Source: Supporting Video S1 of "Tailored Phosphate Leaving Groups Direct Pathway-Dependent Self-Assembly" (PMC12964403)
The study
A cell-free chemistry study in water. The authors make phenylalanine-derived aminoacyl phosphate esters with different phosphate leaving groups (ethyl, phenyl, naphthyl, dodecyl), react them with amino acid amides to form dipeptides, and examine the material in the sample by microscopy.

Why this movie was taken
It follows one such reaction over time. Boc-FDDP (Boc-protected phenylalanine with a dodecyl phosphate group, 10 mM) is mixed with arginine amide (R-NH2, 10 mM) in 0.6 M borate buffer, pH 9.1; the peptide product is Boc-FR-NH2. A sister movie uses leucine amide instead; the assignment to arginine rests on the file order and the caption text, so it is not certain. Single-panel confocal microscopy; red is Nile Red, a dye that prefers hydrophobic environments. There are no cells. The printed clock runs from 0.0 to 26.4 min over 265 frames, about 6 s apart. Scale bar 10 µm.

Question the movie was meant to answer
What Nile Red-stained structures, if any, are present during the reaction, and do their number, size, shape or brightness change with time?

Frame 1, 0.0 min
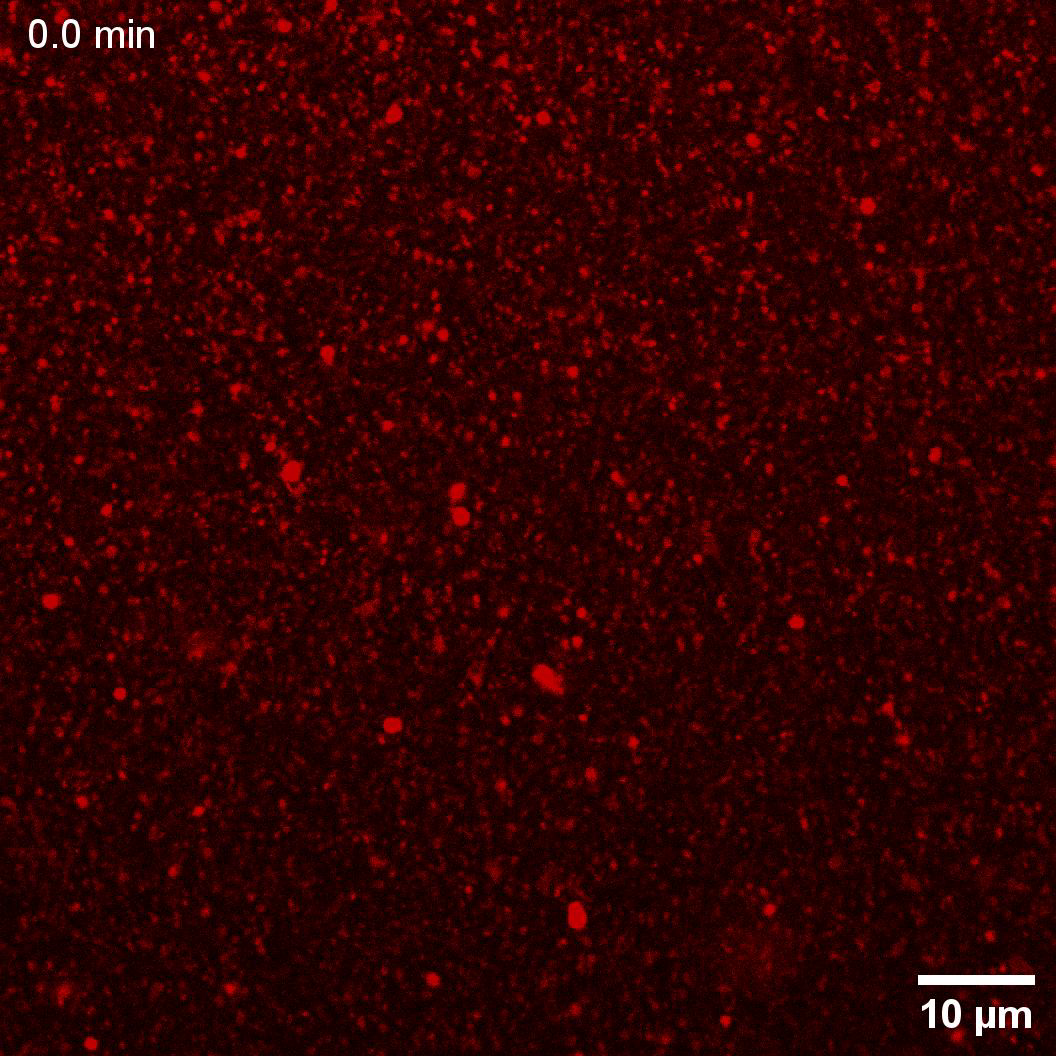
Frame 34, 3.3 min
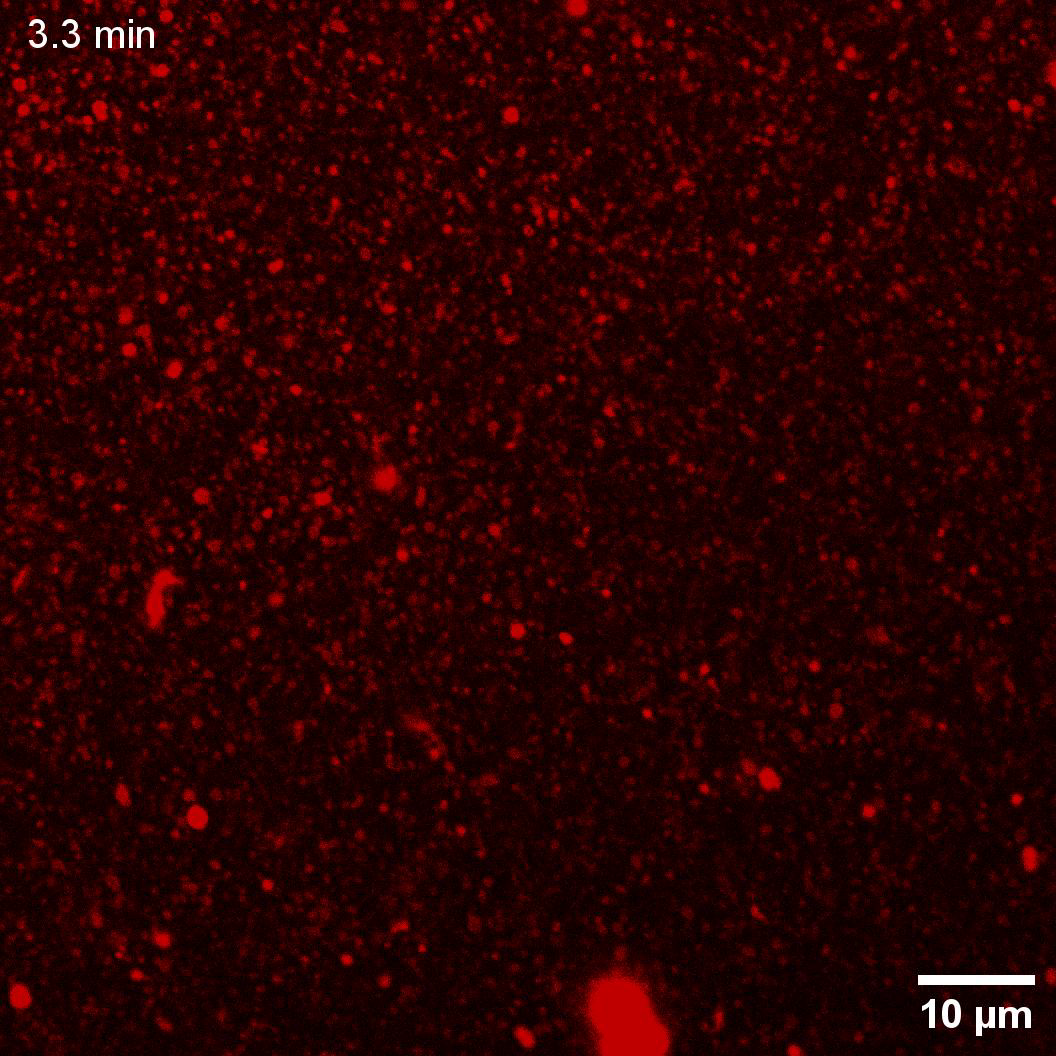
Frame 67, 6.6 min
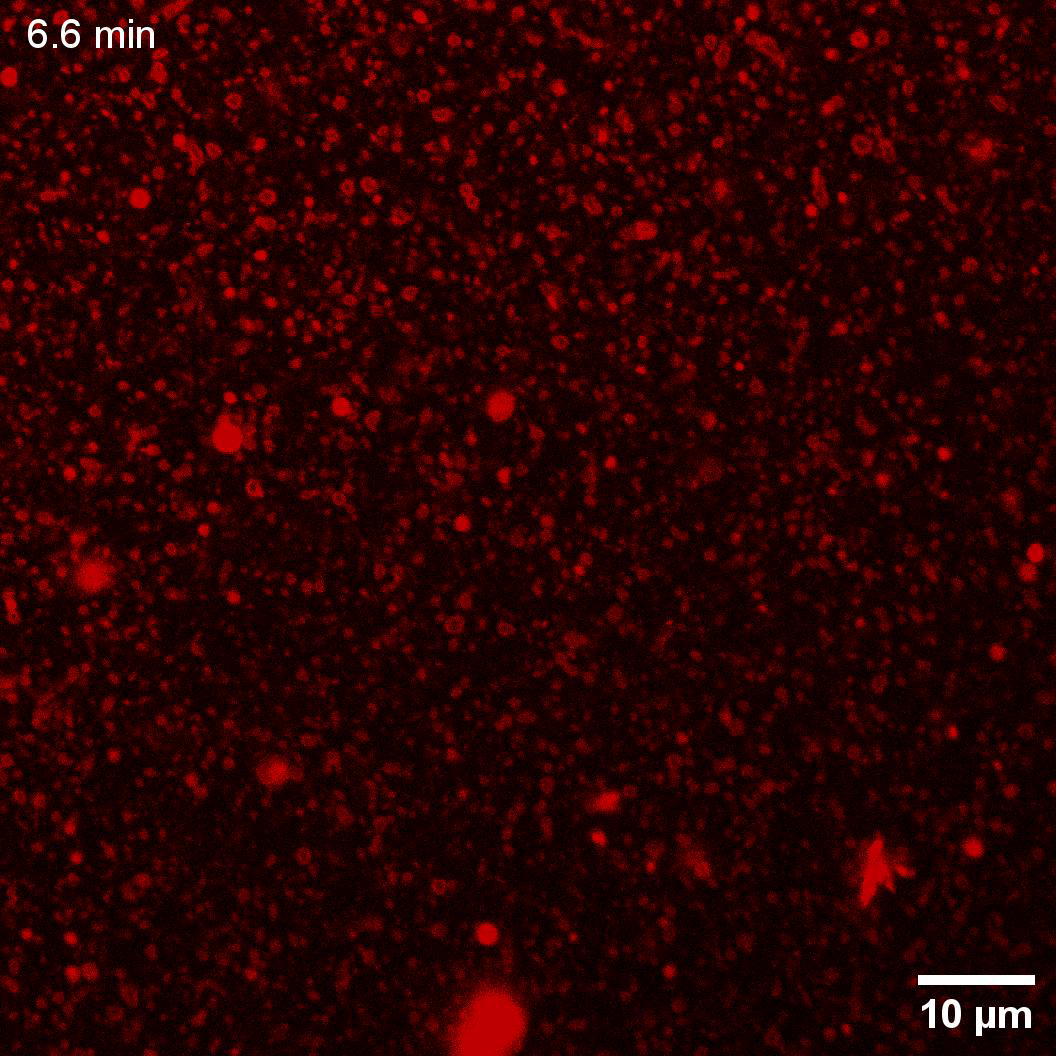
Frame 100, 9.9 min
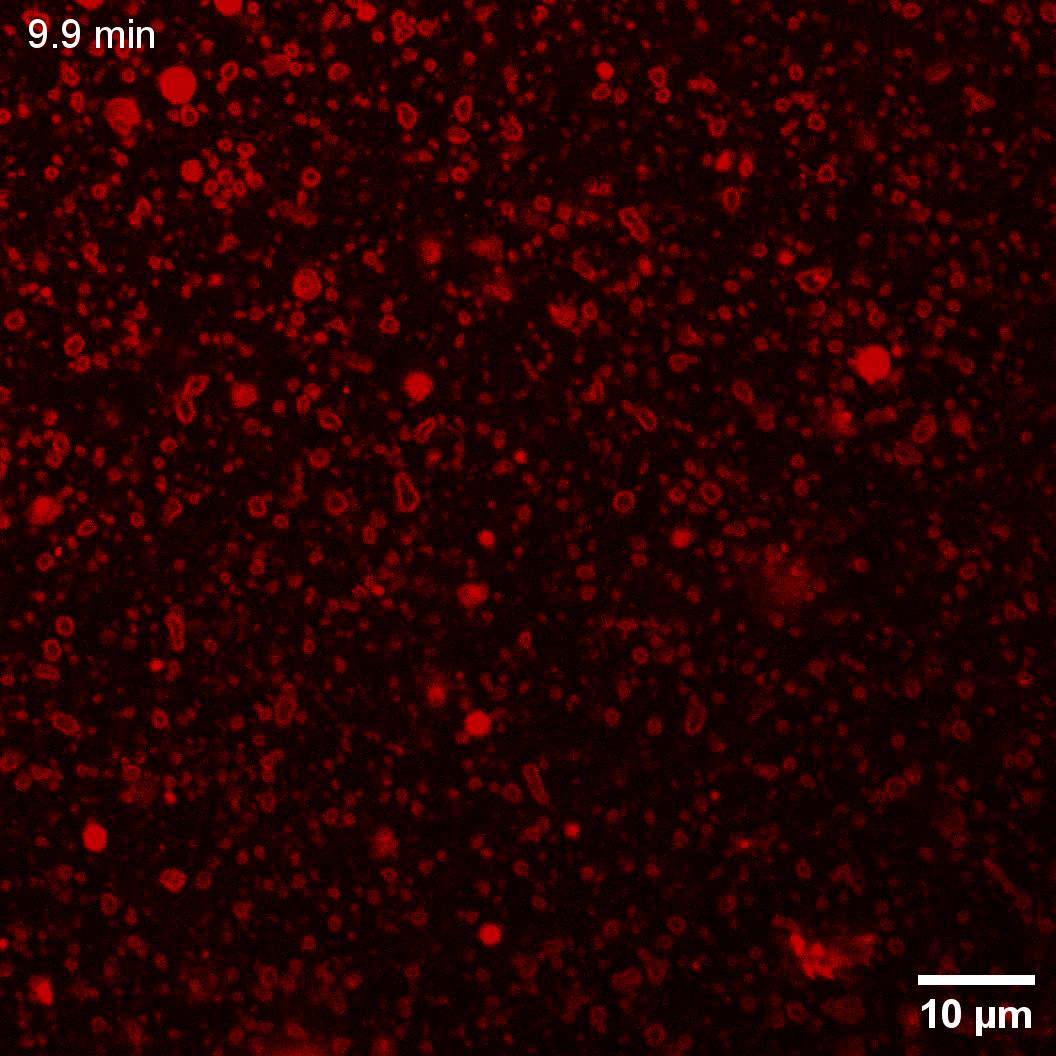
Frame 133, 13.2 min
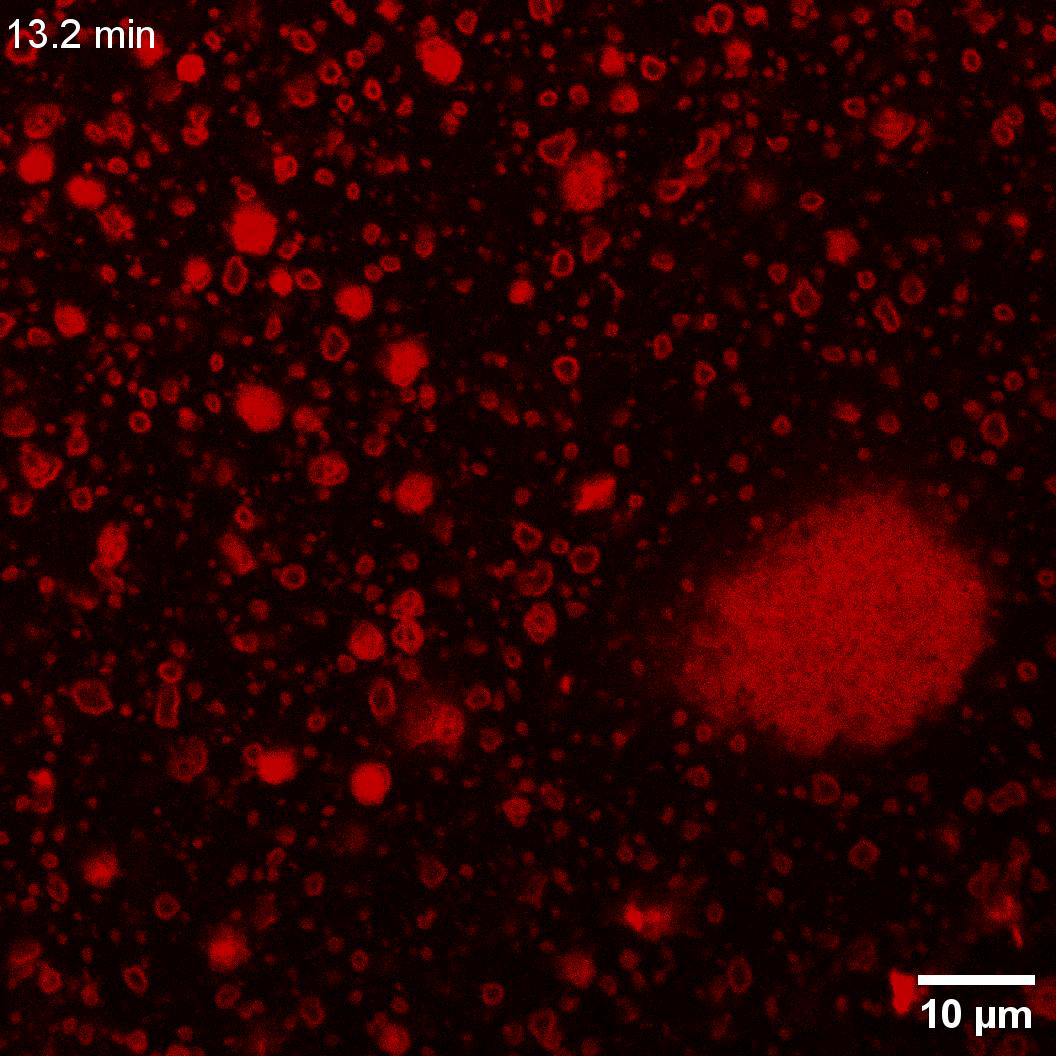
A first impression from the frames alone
Staged change of form: specks, then hollow-looking rings, then filled globules. Seen: dense submicrometre specks at 0.0 min; first possible rings near 5.0 min, clear by 6.6 min; numerous rings of 1-2.5 µm among globules at 13-15 min; few rings and globules of 5-10 µm at 26.4 min. Known: charge balance and packing of mixed amphiphiles can select micelles, bilayers, sponge phases or coacervates. Inference: as dodecyl phosphate is released and cationic Boc-FR-NH2 builds up, the preferred assembly may cross at least two thresholds. Plain coarsening of one phase would not obviously pass through a hollow stage. The movie does not show that the reaction is the cause.

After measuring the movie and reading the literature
Hollow-looking rings peak, then solid blobs dominate
In one movie of a peptide-forming mixture, tiny specks give way to hollow-looking rings that peak at about 12-13 minutes and are almost gone by the end, while solid dye-filled blobs, already present in small numbers at the start, grow alongside them.

What cannot be settled comes first. There is no no-amide control movie, no z-stack and no time-matched chemistry, so neither the reaction as cause nor the nature of the ring walls is tested. All counts come from one field in one movie.

The rise and fall of hollow-looking rings is real. Closed rings are at the noise floor until about frame 67, reach 38 per frame at frames 121-133 and fall to 0.5 at the end. Scrambled images give 0-3. Artificial shells of 1.3-2.6 µm are found at 48-80% in early and late frames alike. A separate measure agrees: bodies of 1.4-3.2 µm with a dim core are 2 of 299 in frames 1-45, 213 of 825 in frames 136-165 and 9 of 215 in frames 236-265.

The order 'then filled globules' is not right. Some 15 filled globules per frame are present in frames 1-13, and they grow throughout, from 0.4% to about 9% of the area. Nor does the speck-to-ring step need a threshold: a shell of 0.6 µm or less shows no dark centre, and speck width grows gradually.

The rings resemble vesicles: thin rims of similar brightness, irregular outlines and dark interiors. Their fate is open. A ring was followed by a filled body in 7 of 1918 steps near the peak and 3 of 305 later, no more than at random places (23 and 3). Ring-globule contact was also no more frequent than chance. These tests are weak: only about one ring in seven was found again, touching rings are missed, and core brightness forms a continuum. Coexistence with a change of dominance is therefore the best description; transfer from rings to globules is conjecture.

The paper's text says only that spherical aggregates develop. Its figure of the arginine reaction shows filled droplets at 5 min, which goes against the movie's specks at that clock time; clock offset, sample history or amide assignment is uncertain. Product was measured at 1 h only. Stills of sister reactions do show rings with globules for leucine and rings before filled clumps for tryptophan. The opened leucine movie does not show the order.

Vesicles from oppositely charged arginine surfactants, with precipitation at equal ratio in one pair, are known. What is left as new is the counted time course in the movie assigned to arginine. The next test is ring loss against conversion at two concentrations, with z-stacks and unsaturated imaging.

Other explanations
1. Two sharp assembly thresholds (first reader): about 15%. For: hollow and filled bodies dominate at different times. Against: globules from frame 1 and gradual speck growth; the speck-to-ring step can be a resolution effect. Not excluded: a threshold for ring loss alone.
2. Rings fill in: about 15% as the main route. For: sizes overlap and intermediate cores exist. Against: no excess of ring-to-filled links (10 of 2223 real, 26 of 2223 random), with low power because most rings are not re-found.
3. Ageing by fusion, aggregation or settling without chemistry as cause: about 35%. For: no control movie, no z-stack. Against: ester alone shows filled droplets at 1 min, not rings, but that is one still without a time course.
4. Optical artefact: about 2%. Against: irregular outlines and dark centres beside filled bodies of like size; scrambled control 0-3.
5. Drift or focus change: about 5%. Drift is real and brings in the giant masses, but both measures change gradually across the field.
Rivals 1-2 compete on route and 3 on cause, so figures need not add to 100%.

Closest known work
Nearest: PMC12964403 (source, opened): Fig. S25 stills show rings then filled clumps with tryptophan amide, Fig. 3e rings with globules for leucine. Left as new: the continuous, counted rise and fall in the movie assigned to arginine, and globules being present before the rings.
PMC11790832 (opened, passages only): same chemistry family; arginine coupling turns small aggregates into larger assemblies; no hollow stage in the passages read.
PMC7557587 (opened, passages only): arginine-based cationic plus anionic surfactants form vesicles; one pair precipitates at equal ratio. Same rule proposed here; differs in being premixed, with no reaction.
PMC9306657 (abstract only): droplets inflate into vesicles, the opposite direction.
PMC10582082 (abstract only): fuel-driven liquid shells; a different system.

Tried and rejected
Radial-profile ring detector: as many hits in scrambled images as in early frames, replaced by the closed-contour detector with controls. Core-minus-edge histograms as a clean two-class split: failed, values form a continuum. Ring fate by linking: run, no excess of filling or contact, but most rings are lost between frames; early frame-to-frame correlation is about 0.1 or less. Steady ring-centre brightness as proof against filling: dropped, since the detector selects dark centres. Script in a check returned nothing and was rerun in parts.

